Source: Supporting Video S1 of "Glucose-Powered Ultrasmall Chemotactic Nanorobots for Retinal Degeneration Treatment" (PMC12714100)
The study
The authors make cerium oxide nanoparticles coated with poly(acrylic acid), either bare (CeNPs) or carrying single gold atoms or gold clusters meant to react with glucose, and test them in solutions, cultured cells, pig eyes and mice.

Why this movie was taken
It is one of three matching movies, one per particle type; the label in the frames says this one is the gold-free CeNPs. Living HT1080 cells (human fibrosarcoma line) were incubated for 30 min with 20 µg/mL DiI-labelled particles, washed, stained and filmed by confocal laser scanning microscopy. Single merged panel: yellow, particles (DiI); green, mitochondria (MitoTracker Green FM); red, lysosomes (LysoTracker Deep Red). Overlapping colours may blend. 14 frames; the printed clock runs from 00:00 to 01:44 "min", read here as minutes:seconds (about 8 s per frame), although the text speaks of observation over a few hours, so the time unit is not certain. Scale bar 10 µm.

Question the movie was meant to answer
Where are the particles relative to the cell, its mitochondria and its lysosomes, and do their positions change over time?

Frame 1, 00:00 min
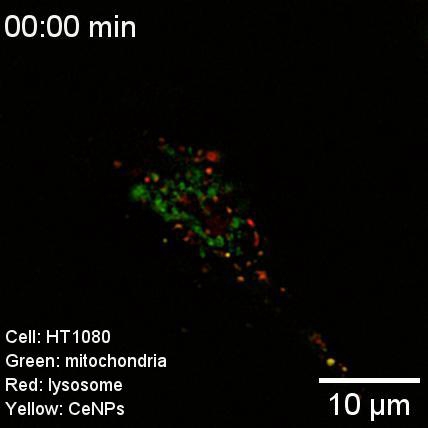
An HT1080 fibrosarcoma cell probably takes up polymer-coated nanoparticles mainly by endocytosis. Motors then carry the vesicles along microtubules while they acidify and fuse with late endosomes and lysosomes. Particles taken up this way would have to escape these membranes to reach the cytosol or the mitochondrial surface. In osteosarcoma cells, DiI-labelled poly(acrylic acid) CeNPs sat in vesicle-like puncta with serum, but spread diffusely without it, suggesting some direct entry (PMC12908425). The movie probes where gold-free CeNPs sit along this route: DiI reports the particles, LysoTracker accumulates in acidic compartments, and MitoTracker marks mitochondria.

After the 30 min pulse and wash, the cell already appears to have loaded much of its acidic compartment. Many puncta around the mitochondria and toward the narrow process blend LysoTracker with DiI, suggesting particles in late endosomes or lysosomes, although neighbouring vesicles within the resolution limit could look the same. Other lysosomes carry little visible DiI. A few puncta are nearly pure DiI: one beside the mitochondria, one off the cell's flank and one near the far end of the process. These could be early, non-acidic endosomes or particles stuck to the surface; without a membrane marker the cell edge is only inferred. Mitochondria crowd the cell body as short pieces and clumps, perhaps because one optical section cuts through their network, and show little clear DiI overlap. DiI could also have left its particles.

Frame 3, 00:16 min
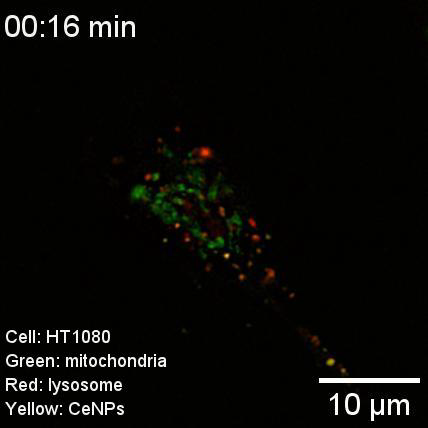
The cell is moving its acidic vesicles while its mitochondria largely hold position, which fits motor transport with pauses. A LysoTracker- and DiI-positive punctum entering the process advanced about 1 µm outward, mostly in the first half of the interval. If the clock reads seconds, its average speed was about 0.1 µm/s, compatible with stop-and-go microtubule transport. The still recognisable vesicle pattern favours seconds over hours.

A curved lysosome on the flank became compact, through shortening, splitting or rotation. The large lysosome at the broad end shifted by just under 1 µm and gained a stronger DiI blend while a nearby punctum vanished; fusion is possible, but so is movement through focus. The isolated DiI-rich puncta off the flank and near the process tip stayed put, as surface-stuck or tethered particles would. The one beside the mitochondria barely moved, and its paler blend is too slight to show acidification. Thin mitochondrial filaments now visible support a network cut by the optical section, still without clear DiI accumulation.

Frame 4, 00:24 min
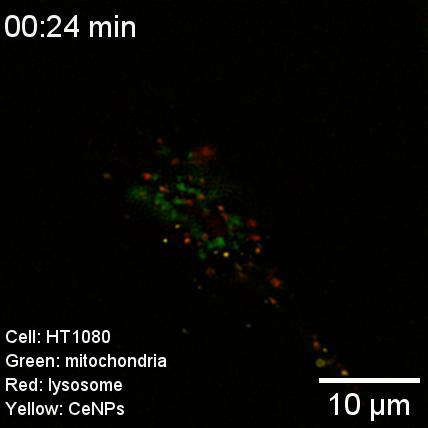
The cell keeps redistributing its acidic vesicles, and DiI-rich cargo near the process tip now moves too. The bright DiI punctum there has left its place, and a dim, ring-like DiI structure lies about 0.8 µm away, roughly half of that toward the cell body and the rest sideways across the process. A smaller DiI punctum nearby was already there, so it is not a fragment of the bright one. The bright punctum may have moved or been replaced as another vesicle entered focus; the ring could be DiI on a vesicle rim or just defocus. If it moved, it is probably inside the cell, which weakens my earlier surface-stuck reading for this one; the flank punctum still holds.

The curved lysosome at the base of the process apparently advanced about 1 µm outward, again motor-like if the clock reads seconds. The big lysosome and mitochondria at the broad end blurred and dimmed, while the flank DiI punctum and two faint, fixed puncta beyond the cell all brightened in place. Focus has probably shifted toward the substrate, rather than cargo being lost or mitochondria depolarising, and the flank punctum behaves like these probably substrate-bound spots. One lysosome abuts a mitochondrion, but DiI still does not clearly trace mitochondria.

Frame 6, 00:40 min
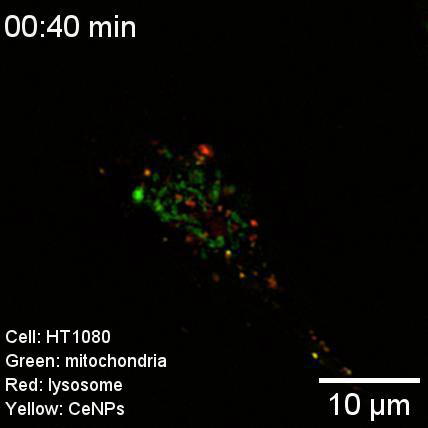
The cell now carries DiI-rich cargo inward along its process. The dim ring near the tip became a compact, bright DiI punctum in about the same place, then moved almost 1 µm toward the cell body in the second half of the interval. If the clock reads seconds, that is about 0.1 µm/s, compatible with dynein-driven endosome transport with pauses. The ring was therefore probably a defocused vesicle, and its movement strengthens the case for internalised particles. The acidic vesicle at the base of the process stopped advancing and slipped back about 0.4 µm.

At the broad end, a LysoTracker-dominated vesicle elongated with a DiI-rich part, then became compact with a stronger DiI blend. A particle-bearing endosome may have docked or fused with a lysosome, but overlap of two vesicles would look the same.

The mitochondrial network and large lysosome sharpened again while the flank DiI punctum dimmed in place, supporting the focal shift. The network returned to about its earlier MitoTracker signal, but the rounded mitochondrial body at the cell margin became roughly twice as bright at its peak and about a third smaller than before the shift. It could be a clump drawing together, a swollen mitochondrion or simply a body now better focused; neither it nor the filaments show clear DiI.

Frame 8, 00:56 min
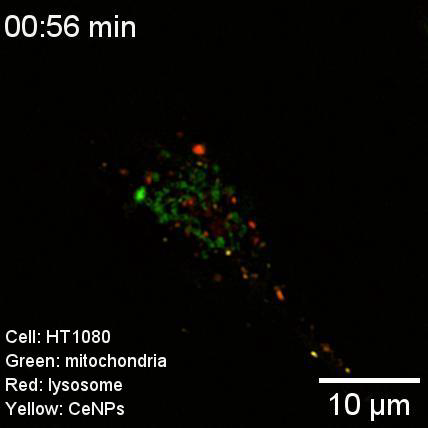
The cell is carrying particle-bearing acidic vesicles outward while drawing others inward. The LysoTracker- and DiI-positive vesicle at the base of the process advanced about 1.5 µm, faster in the first half, and now lies elongated along the process, as expected of cargo pulled along microtubules, probably by kinesin. Beyond the broad end, a small LysoTracker punctum came into view and then apparently moved about 1.6 µm toward the cell within 8 s, a rate suggesting dynein transport. The DiI-rich punctum near the process tip nearly stopped after its inward run, so pauses are part of its movement.

Near the rounded mitochondrial body, the compact DiI-LysoTracker vesicle elongated again and lost DiI blend, which weakens my fusion reading and favours transient overlap, contact or a focal change. The large lysosome rounded up as adjacent DiI puncta became distinct.

The DiI punctum beside the mitochondria stayed put, probably tethered. Mitochondria largely held position, still without clear DiI accumulation.

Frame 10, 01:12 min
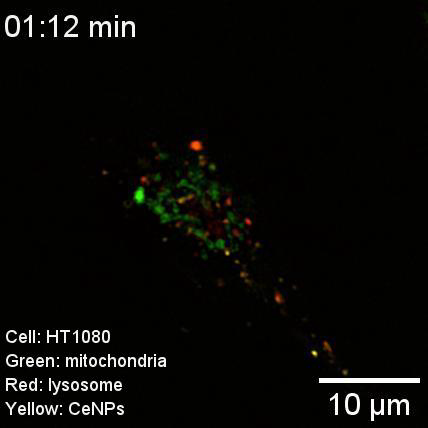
The cell is now gathering DiI-rich cargo among its mitochondria. Beside a LysoTracker vesicle there, DiI-rich puncta appeared in the first half of the interval; by its end they form a rod about 1.5 µm long, while the LysoTracker signal faded. It could be a tubular endosome, two touching vesicles or cargo moving during the scan. It does not establish delivery to mitochondria: it shows no clear match to a filament, and overlapping MitoTracker and LysoTracker can mimic DiI.

The large lysosome moved about 0.4 µm away from the mitochondria in the first half, then paused, and its DiI blend strengthened afterward. The vesicle at the base of the process has nearly stopped after its outward run, and the DiI-rich punctum near the process tip remains paused, both consistent with stop-and-go transport. The inward-moving LysoTracker punctum beyond the broad end probably continued about another 1.2 µm toward the cell in the first half, reaching the neighbouring vesicles, then disappeared through either defocus or merging with one of them. The flank punctum and the one beside the mitochondria still hold position.

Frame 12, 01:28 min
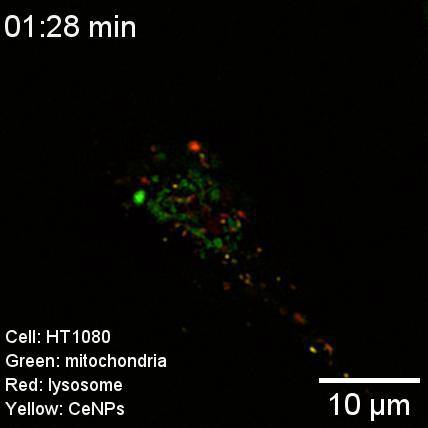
The cell has restarted outward transport of its particle-bearing acidic vesicle. After its pause, the LysoTracker- and DiI-positive vesicle moved almost 3 µm along the process, continuing across both halves of the interval. If the clock reads seconds, that is nearly 0.2 µm/s, consistent with kinesin-driven lysosome transport. It ends dimmer and with a weaker DiI blend, which may be defocus rather than release of particles.

Among the mitochondria, the DiI-rich rod first broke into separate puncta, then became a dimmer, longer beaded line with more LysoTracker blend at one end. Several vesicles or a beaded tubule now seem likelier than a single uniform tubule. A new DiI punctum appeared nearby late in the interval, origin unresolved. A LysoTracker vesicle on the flank shifted about 0.9 µm toward the broad end in the second half, while the large lysosome and flank DiI punctum held.

The rounded mitochondrial body became more compact, perhaps by turning; mitochondria still show no clear particle delivery.

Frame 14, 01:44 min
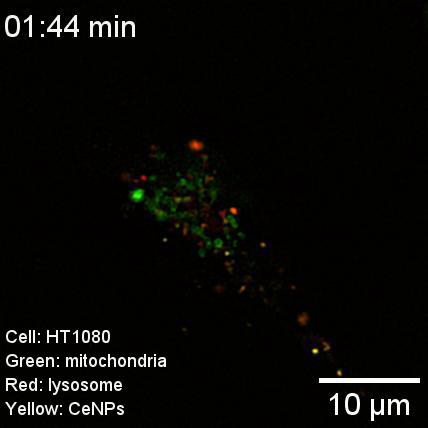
The cell again pauses its outward-moving vesicle while cargo closer to the mitochondria keeps rearranging. The LysoTracker- and DiI-positive vesicle in the process advanced about 0.5 µm in the first half, then stalled with a slight slip back. Its DiI blend returned, so the earlier weakening was probably defocus, not particle release. Near the process tip, the outermost DiI punctum ends about 0.7 µm from its former place, but midway through the interval dim signal sat at both places. It may have been replaced by a neighbour rather than carried by dynein, while the brighter one beside it stayed paused.

The LysoTracker vesicle on the flank moved about 0.8 µm along the mitochondria and gained DiI blend on the way, then held. It may have docked or fused with a particle-bearing endosome, but overlap or refocusing would look similar. Among the mitochondria, the beaded DiI line became two clumps richer in LysoTracker, then two short DiI segments in a row, favouring separate vesicles over one tubule. The DiI punctum beside the mitochondria was missing from its place midway, with another about 0.7 µm away, and a punctum was back there at the end, through brief movement, exchange or focus.

Mitochondria look more dotted and ring-like, perhaps only because of focus: the flank punctum and the fixed spots beyond the cell brightened again at the end, as in the earlier focal shift. Over the movie, particles mostly behave as vesicle cargo, many blended with LysoTracker, without clear mitochondrial delivery.

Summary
HT1080 cells probably take up these particles mainly by endocytosis, into vesicles that mature toward acidic lysosomes while kinesin and dynein move them along microtubules. After the 30 min pulse, this cell already held many puncta blending DiI and LysoTracker (00:00), suggesting particles in late endosomes or lysosomes, alongside DiI-poor lysosomes and DiI-rich puncta with little LysoTracker.

One particle-bearing acidic vesicle, apparently the same throughout, moved outward along the process by roughly 6 µm net, slipping back about 0.4 µm by 00:40, pausing around 01:12, running almost 3 µm by 01:28 and stalling near 01:44. DiI-rich cargo near the process tip shifted about 1.8 µm, mostly inward, between 00:16 and 00:48, then paused. A small LysoTracker punctum beyond the broad end moved 1.6 µm inward between 00:48 and 00:56. Such two-way, stop-and-go movement fits motor transport: averages of 0.1–0.2 µm/s lie below the median run speeds near 0.6 µm/s reported for lysosomes in another cell type (PMC3908945), as expected if pauses are included. The flank punctum stayed put and brightened together with two fixed spots beyond the cell, so it is probably stuck to the substrate or cell surface.

Among the mitochondria, a DiI-rich rod formed by 01:12 and later resolved into separate pieces. The large lysosome gained DiI blend by 01:12, while its shape fluctuated. Mitochondria largely held position but looked more ring-like at the end. Focal shifts at 00:24 and probably 01:44 limit brightness comparisons.

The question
The movie answers this partly. DiI-labelled CeNPs lie mostly in small puncta around the mitochondria and along the process, many blended with LysoTracker (00:00, 00:56), so many are probably in acidic vesicles. Positions do change: the process vesicle moves outward (00:00 to 01:44) and tip cargo moves inward (00:16 to 00:48), while the flank punctum holds. DiI does not clearly trace mitochondria; the rod at 01:12 shows proximity, not delivery. No lasting release or escape is evident. This agrees with osteosarcoma cells, where DiI-labelled poly(acrylic acid) CeNPs did not overlap mitochondria and undyed ones sat mainly in membrane-bound vesicles (PMC12908425). One merged optical section without a membrane marker cannot separate overlap from fusion or prove every punctum is internal, and DiI may have left its particles inside the cell. The clock most likely reads minutes and seconds: it carries over at 60, and a matching movie with the same clock format runs past 50:00. Changes over hours therefore remain untested here.

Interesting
The rounded mitochondrial body at the margin became roughly twice as bright in MitoTracker and more compact between 00:16 and 00:40 and stayed so, while the rest of the network only recovered from the focal shift. Other mitochondria changed from clumps and filaments (00:00, 01:12) to rings and dots (01:44). This could mean condensation, swelling or curling under imaging, dye or particle stress, but focus could explain it; confidence is low. Z-stacks with a potential-sensitive dye, particle-free controls and reduced light would test it.

The large lysosome became richer in DiI blend (00:24 to 01:12, again at 01:36), then looked weaker at 01:44. It could be a hub receiving cargo by fusion, but its blend rises and falls with its brightness, so focus explains at least part of this; confidence is low. Separate-channel volume imaging with LAMP1 and a fusion block would help.

A dim, diffuse LysoTracker haze persisted among the mitochondria throughout. Its persistence is fairly sure, its source is not: an out-of-focus lysosome cluster near the nucleus, or weak dye retention elsewhere. Z-stacks with LAMP1, a nuclear stain and bafilomycin, which blocks acidification, would distinguish these.

